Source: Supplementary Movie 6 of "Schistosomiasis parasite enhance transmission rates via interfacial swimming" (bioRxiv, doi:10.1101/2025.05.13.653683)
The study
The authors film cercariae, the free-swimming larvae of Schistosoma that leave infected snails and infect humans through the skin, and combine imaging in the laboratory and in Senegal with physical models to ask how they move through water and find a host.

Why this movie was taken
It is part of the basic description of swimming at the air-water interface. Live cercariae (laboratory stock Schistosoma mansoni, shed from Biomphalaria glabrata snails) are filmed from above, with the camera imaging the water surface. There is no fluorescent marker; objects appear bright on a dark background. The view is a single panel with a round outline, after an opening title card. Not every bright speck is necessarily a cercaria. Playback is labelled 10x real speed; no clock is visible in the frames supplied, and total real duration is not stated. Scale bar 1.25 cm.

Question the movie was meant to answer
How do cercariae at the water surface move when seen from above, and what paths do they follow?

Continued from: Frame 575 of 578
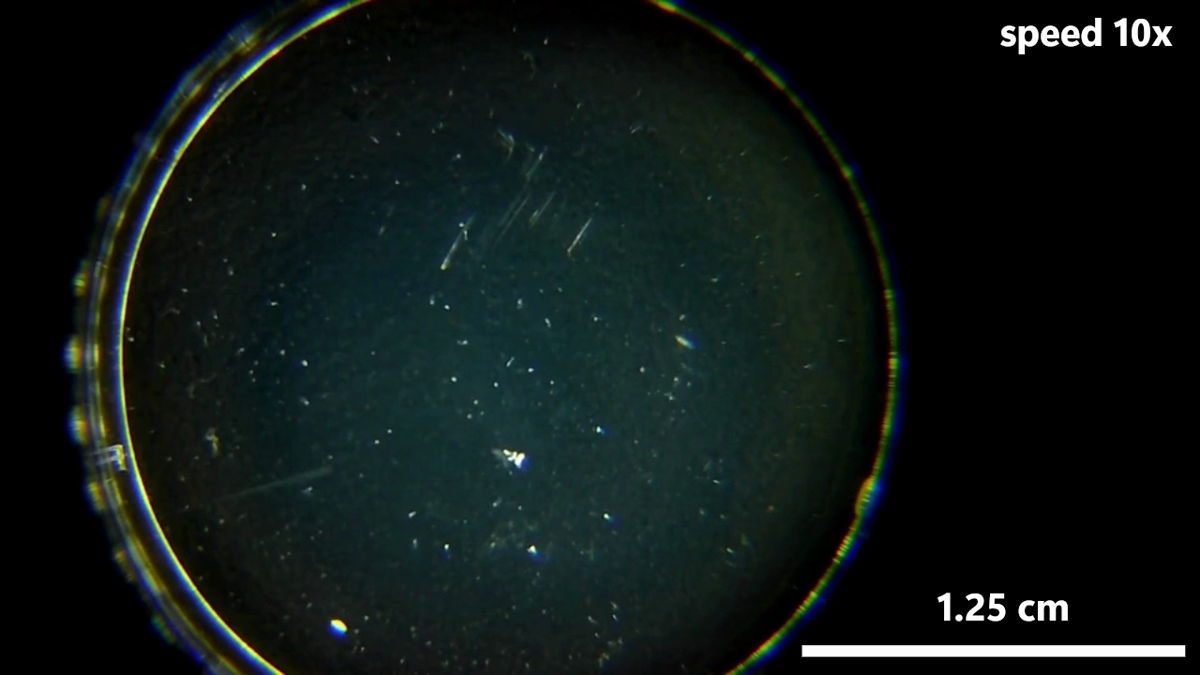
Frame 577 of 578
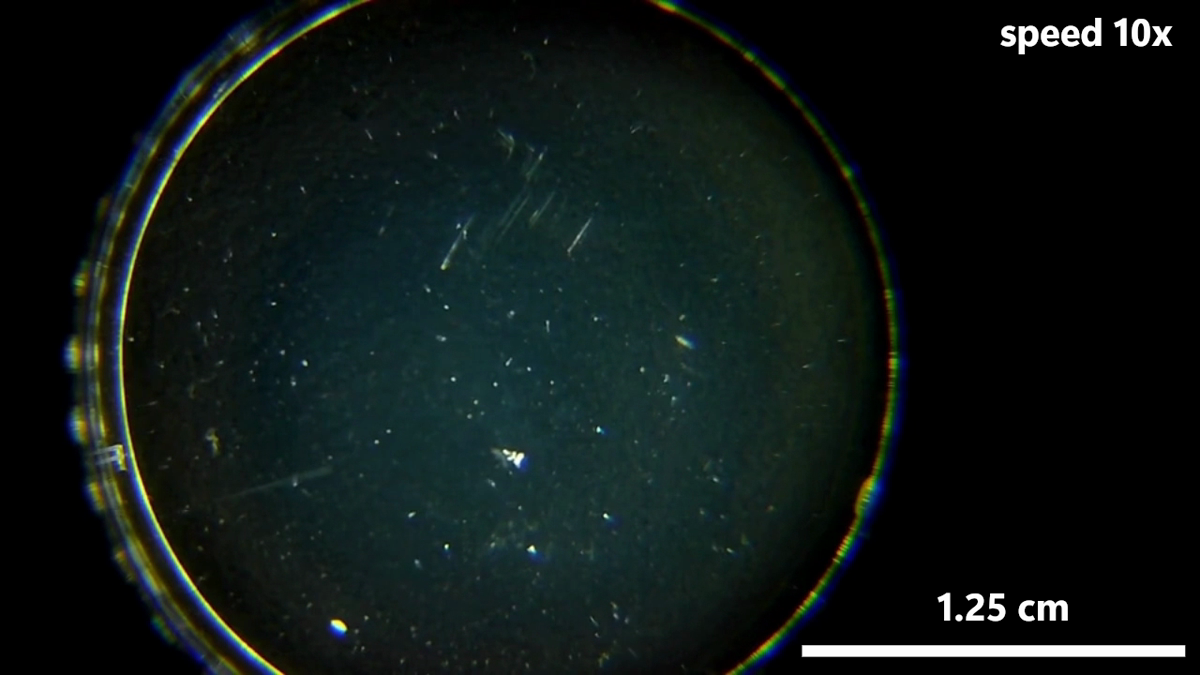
Several cercariae are still under way when the movie ends, so swimming persists among resting neighbours even over this last 0.7 s or so (if playback is near 30 frames per second). Below the streaks, one larva advances about 0.7 mm toward the left wall at roughly 1 mm/s. Nearby, a slower one moves about 0.4 mm toward the streaks, widening its distance from a motionless body from about 0.5 to 0.8 mm. That body does not follow, so any capillary attraction between the two is too weak to pull it along.

Two others bend as they travel about 0.7 mm: one far to the left of the clump, and one just below it whose body axis also swings round. Rotation of the axis along with the path fits self-steering, probably by uneven tail beating, though the tail is unresolved.

The clump and many specks show no measurable shift, as expected for so weak a drift over so short a time. No new behaviour appears.

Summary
*S. mansoni* cercariae swim by beating a forked tail on finite glycogen stores, as known from other work (PMC2632657). Here they move independently, alternating runs with rests, and many of them circle. Times and speeds assume 30 frames per second.

The first view (from about 2 s, frame 63) shows dispersed bodies. During the 1x segment, larvae swim arcs, straight runs and closed circles at about 0.7–1.2 mm/s; some start from rest or stop without coasting (frames 127–415, about 4–14 s). One larva closes its first circle by frame 199, and another returns to within 0.1 mm of its earlier position between frames 271 and 415. Playback switches to 10x at frame 436, so the remainder covers roughly 47 s of real time. It shows repeated circles (frames 449–533), runs of 6–8 mm (495, 523) and a tight loop (533). Similar speeds in both segments indicate compressed time, not greater vigour.

Pairs form Vs and mostly separate; no raft forms. The central clump drifts by less than 1 mm overall, far too slowly to explain the runs. Several larvae are still swimming at the end.

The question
Largely answered. Seen from above, cercariae move in self-propelled bouts separated by rests, and sustained bouts often bend into circles of about 0.4–1 mm radius that may be repeated several times nearly in place (199, 271, 415, 449, 469, 495). Straighter runs and broad curves also occur (343, 523, 547). Both senses of turning occur side by side, clockwise (as displayed) more often: about 60% of the tracked path and turning in the 10x segment. Larvae that could be followed for long mostly kept one sense, some of them across rests.

Crossings still lose identities, so long-term spread and typical rest durations cannot be measured. Tails and swimming direction, head-first or tail-first, are unresolved, so the turning mechanism remains inferred. The view also cannot confirm that every body is at the surface.

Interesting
1. Each larva seems to have its own turning sense and strength. Most circles are swum at 0.7–1 mm/s, and only loops near 0.25 mm radius are clearly slow, about 0.5 mm/s (frames 199, 415, 469, 495, 533). One explanation is that a larva lying at the surface cannot roll, so an asymmetric beat is not averaged out; mouse sperm that do not roll circle for this reason (PMC4354980). Confidence is high for the circles, moderate for individual handedness, low for cause and for any role in local search. Long tracks of single larvae with high-speed tail imaging would test this.

2. Close Vs usually break up, though one pair travels nearly 2 mm together (frames 449, 533, 565). Thrust may overcome capillary or hydrodynamic attraction. Confidence is high that many associations are transient, low for the cause. Compare live larvae, immobilised larvae and matched floating particles.

3. Non-swimming bodies behave differently: the clump and at least four bright specks within about 4 mm of it drift together, while more than half of the bright points stay fixed to within 0.1 mm for the whole 10x segment (compare frames 449, 505, 539, 577). The fixed ones may be debris or objects on the dish floor, so not every still body is a resting larva; others clearly are, because they later swim. Confidence is moderate. Simultaneous side-view imaging and surface tracers would separate depth, attachment and rest.

